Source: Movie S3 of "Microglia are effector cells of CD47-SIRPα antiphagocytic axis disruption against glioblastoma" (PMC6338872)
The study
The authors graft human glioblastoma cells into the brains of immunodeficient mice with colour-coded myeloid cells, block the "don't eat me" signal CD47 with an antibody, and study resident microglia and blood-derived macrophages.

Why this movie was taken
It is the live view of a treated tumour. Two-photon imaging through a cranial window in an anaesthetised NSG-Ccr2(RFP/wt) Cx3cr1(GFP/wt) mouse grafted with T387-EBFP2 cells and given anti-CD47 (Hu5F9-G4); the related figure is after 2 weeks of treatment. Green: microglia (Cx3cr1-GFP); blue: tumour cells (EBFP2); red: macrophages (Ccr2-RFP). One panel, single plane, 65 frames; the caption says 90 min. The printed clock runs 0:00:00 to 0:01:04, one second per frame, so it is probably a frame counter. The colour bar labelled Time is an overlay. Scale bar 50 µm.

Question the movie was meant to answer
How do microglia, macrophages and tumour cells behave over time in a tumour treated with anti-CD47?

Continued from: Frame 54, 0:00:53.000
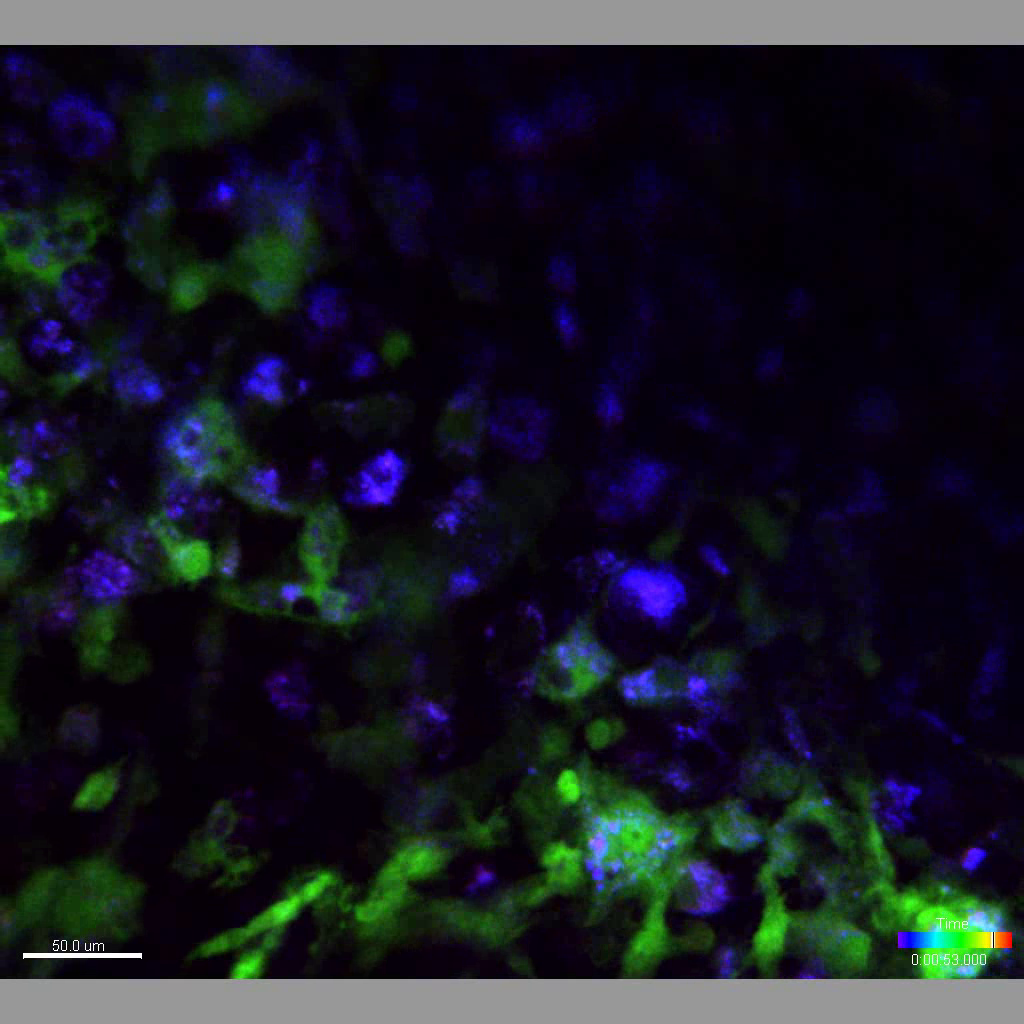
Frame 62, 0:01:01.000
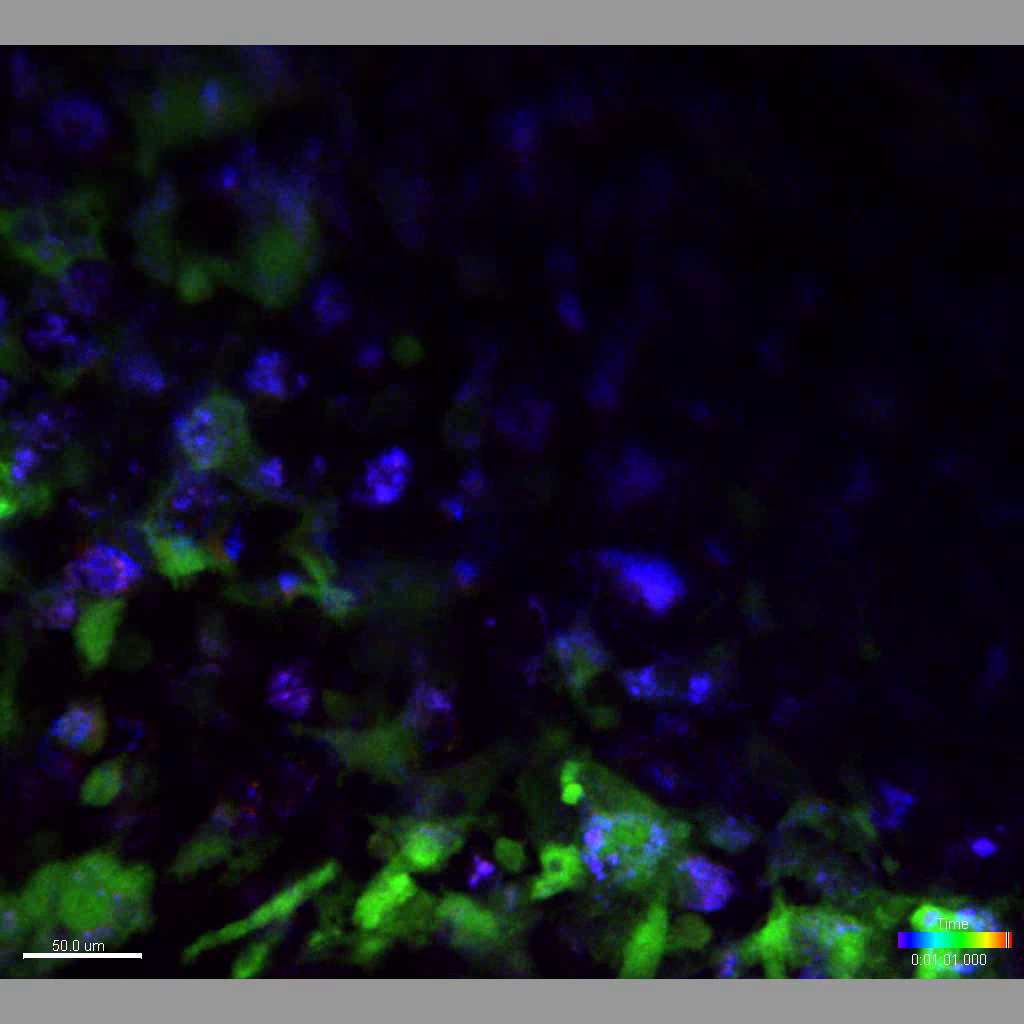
The cargo-laden microglia still hold their load while smaller microglia beside them reshape. Over about 11 minutes, the broad microglia keeps its EBFP2 puncta, still crowded along one edge even as its GFP dims, as retained phagosomal fragments would. The rounded tumour cell stays at its margin, not engulfed after more than 20 minutes of visible contact.

On the opposite side, a neighbouring microglia gradually forms a GFP ring around a dark centre about 5 µm wide, without EBFP2: perhaps a macropinocytic cup or a vacuole coming into view. A small, bright GFP body above it changes from an oval to a hook, then to two lobes, possibly by actin-driven protrusion. The large, bright tumour cell draws out into a wedge, by reshaping or depth change.

An oval, vacuolated microglia toward the dense tumour keeps its shape until it is distorted by tissue motion in the last frame, while a compact bright neighbour puts out short spikes and broadens. Drift explains much of the rest: microglia near the bottom brighten as higher ones fade. Ccr2-RFP appears beside displaced EBFP2 copies, a motion artefact, so macrophages remain unsupported.

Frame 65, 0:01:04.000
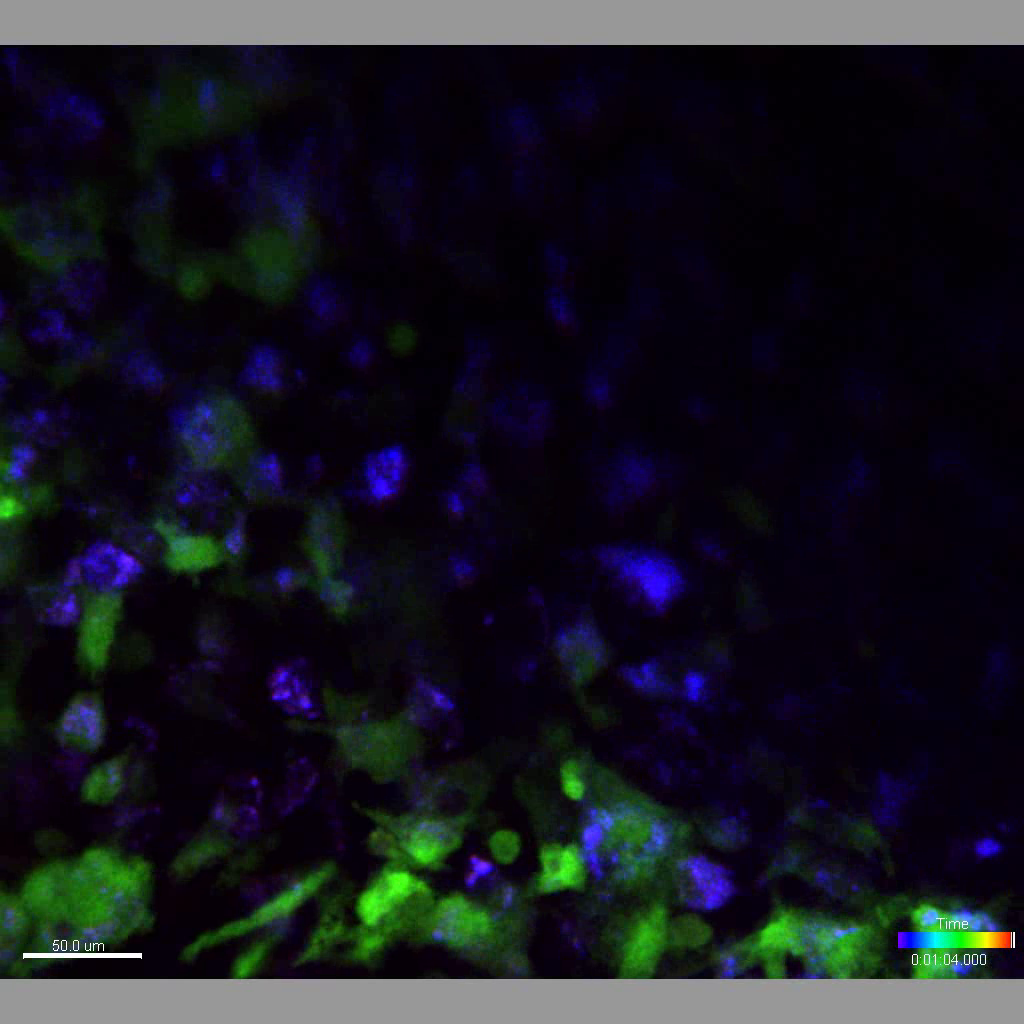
The cargo-laden microglia end the movie still holding EBFP2 puncta, while small microglial bodies beside them keep changing shape. Over these last 4 minutes or so, the broad microglia keeps its puncta crowded along the same edge, and the rounded tumour cell stays uneaten at its margin. The neighbouring GFP ring loses most of its dark centre and becomes an angular body. A macropinocytic cup or vacuole may have closed or shrunk, or left the plane; no EBFP2 cargo is seen entering. The two-lobed body above it merges into one smooth oval, so its lobes were transient, and a third GFP body nearby rounds up to about 13 µm.

Ccr2-RFP flares briefly beside tumour cells, then vanishes, again as a motion fringe. Overall, this plane shows mostly stationary, locally active microglia with probable tumour cargo, but no complete engulfment and no convincing macrophage. Without an untreated comparison, it cannot show that CD47 blockade caused the uptake.

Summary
Anti-CD47 should lift the CD47-SIRPα brake on engulfment, leaving microglia free to act on pro-engulfment cues from glioblastoma cells. Times assume 65 frames span 90 min.

At the start, reactive, often foamy microglia border the dense tumour, some with EBFP2 inside their outlines. One inclusion stays with its GFP cell as the tissue shifts, about 9-10 µm wide through clock 0:38 (53 min) and still faintly visible at the end, so uptake probably preceded imaging. Its size hardly changes, but its signal is saturated, so slow digestion is only a guess. In a basket-like cluster, a microglia holds a 6-7 µm EBFP2 particle (0:08-0:31, about 11-43 min), gathers its processes against it and forms a cup; the particle then fades, by uptake or by leaving the plane. Depth changes affect the whole movie: early on, the basket and its tumour cell brighten and dim together while strands do the reverse, and from about 0:25 a new level replaces much of the tissue. Many apparent shape changes therefore cannot be assigned to cell behaviour. A broad microglia studded with EBFP2 puncta appears by 0:45 (about 63 min) and keeps them to the end, while an adjacent tumour cell remains uneaten. Small GFP bodies beside it reshape within minutes.

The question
Partly. In this treated tumour, microglia touch tumour cells, remodel locally and probably carry tumour material, but stay mostly in place. The persistent inclusion (0:00, 0:16, 0:38) and the EBFP2 puncta around a probable nucleus (0:53, 1:04) are the best evidence for cargo; the outer cup (0:28-0:30) is the nearest thing to uptake. No tumour cell is seen being engulfed from start to finish. Tumour cells mostly persist, with ambiguous shape changes. The RFP channel gives only a dim copy of EBFP2, which separates into fringes when tissue moves; a companion treated movie (S4) does show compact Ccr2-RFP cells, so the reporter works and macrophages are simply not evident in this plane. In the study's untreated movie (S5), GFP cells also overlap EBFP2 signal, so overlap alone cannot prove uptake or be credited to CD47 blockade.

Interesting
1. Some microglia are packed with 5-10 µm vacuoles (0:38, 0:53), most dark and a few hazy with EBFP2. Swollen phagolysosomes, lipid or myelin storage could explain this, implying a digestive bottleneck. The vacuoles are clear; their contents are unknown. Staining for LAMP1, neutral lipid and myelin, plus a pH-sensitive tumour reporter, would separate these.

2. A rounded tumour cell stays against a cargo-laden microglia for over 20 min without uptake (0:45-1:04). The microglia may be saturated, or the target may lack an "eat me" cue or bound antibody; in other glioma models, CD47 blockade alone stimulated phagocytosis poorly (PMC7083893). Contact is moderately certain, since a depth gap is possible. Fast z-stacks with labelled Hu5F9-G4 and calreticulin staining would test this.

3. Small, process-free GFP bodies about 13 µm wide (0:00, 0:38, 1:04) may be rounded microglia, dying cells or Cx3cr1-positive monocytes with low Ccr2. One becomes notched and caps a dark space (0:10-0:30). Confidence in any identity is low, and after stroke, recruited Ccr2-positive monocytes appear to become Cx3cr1-positive macrophages, with less RFP in double-positive cells (PMC5097435). P2RY12/TMEM119 staining, a death dye and blood-lineage tracing would identify them.

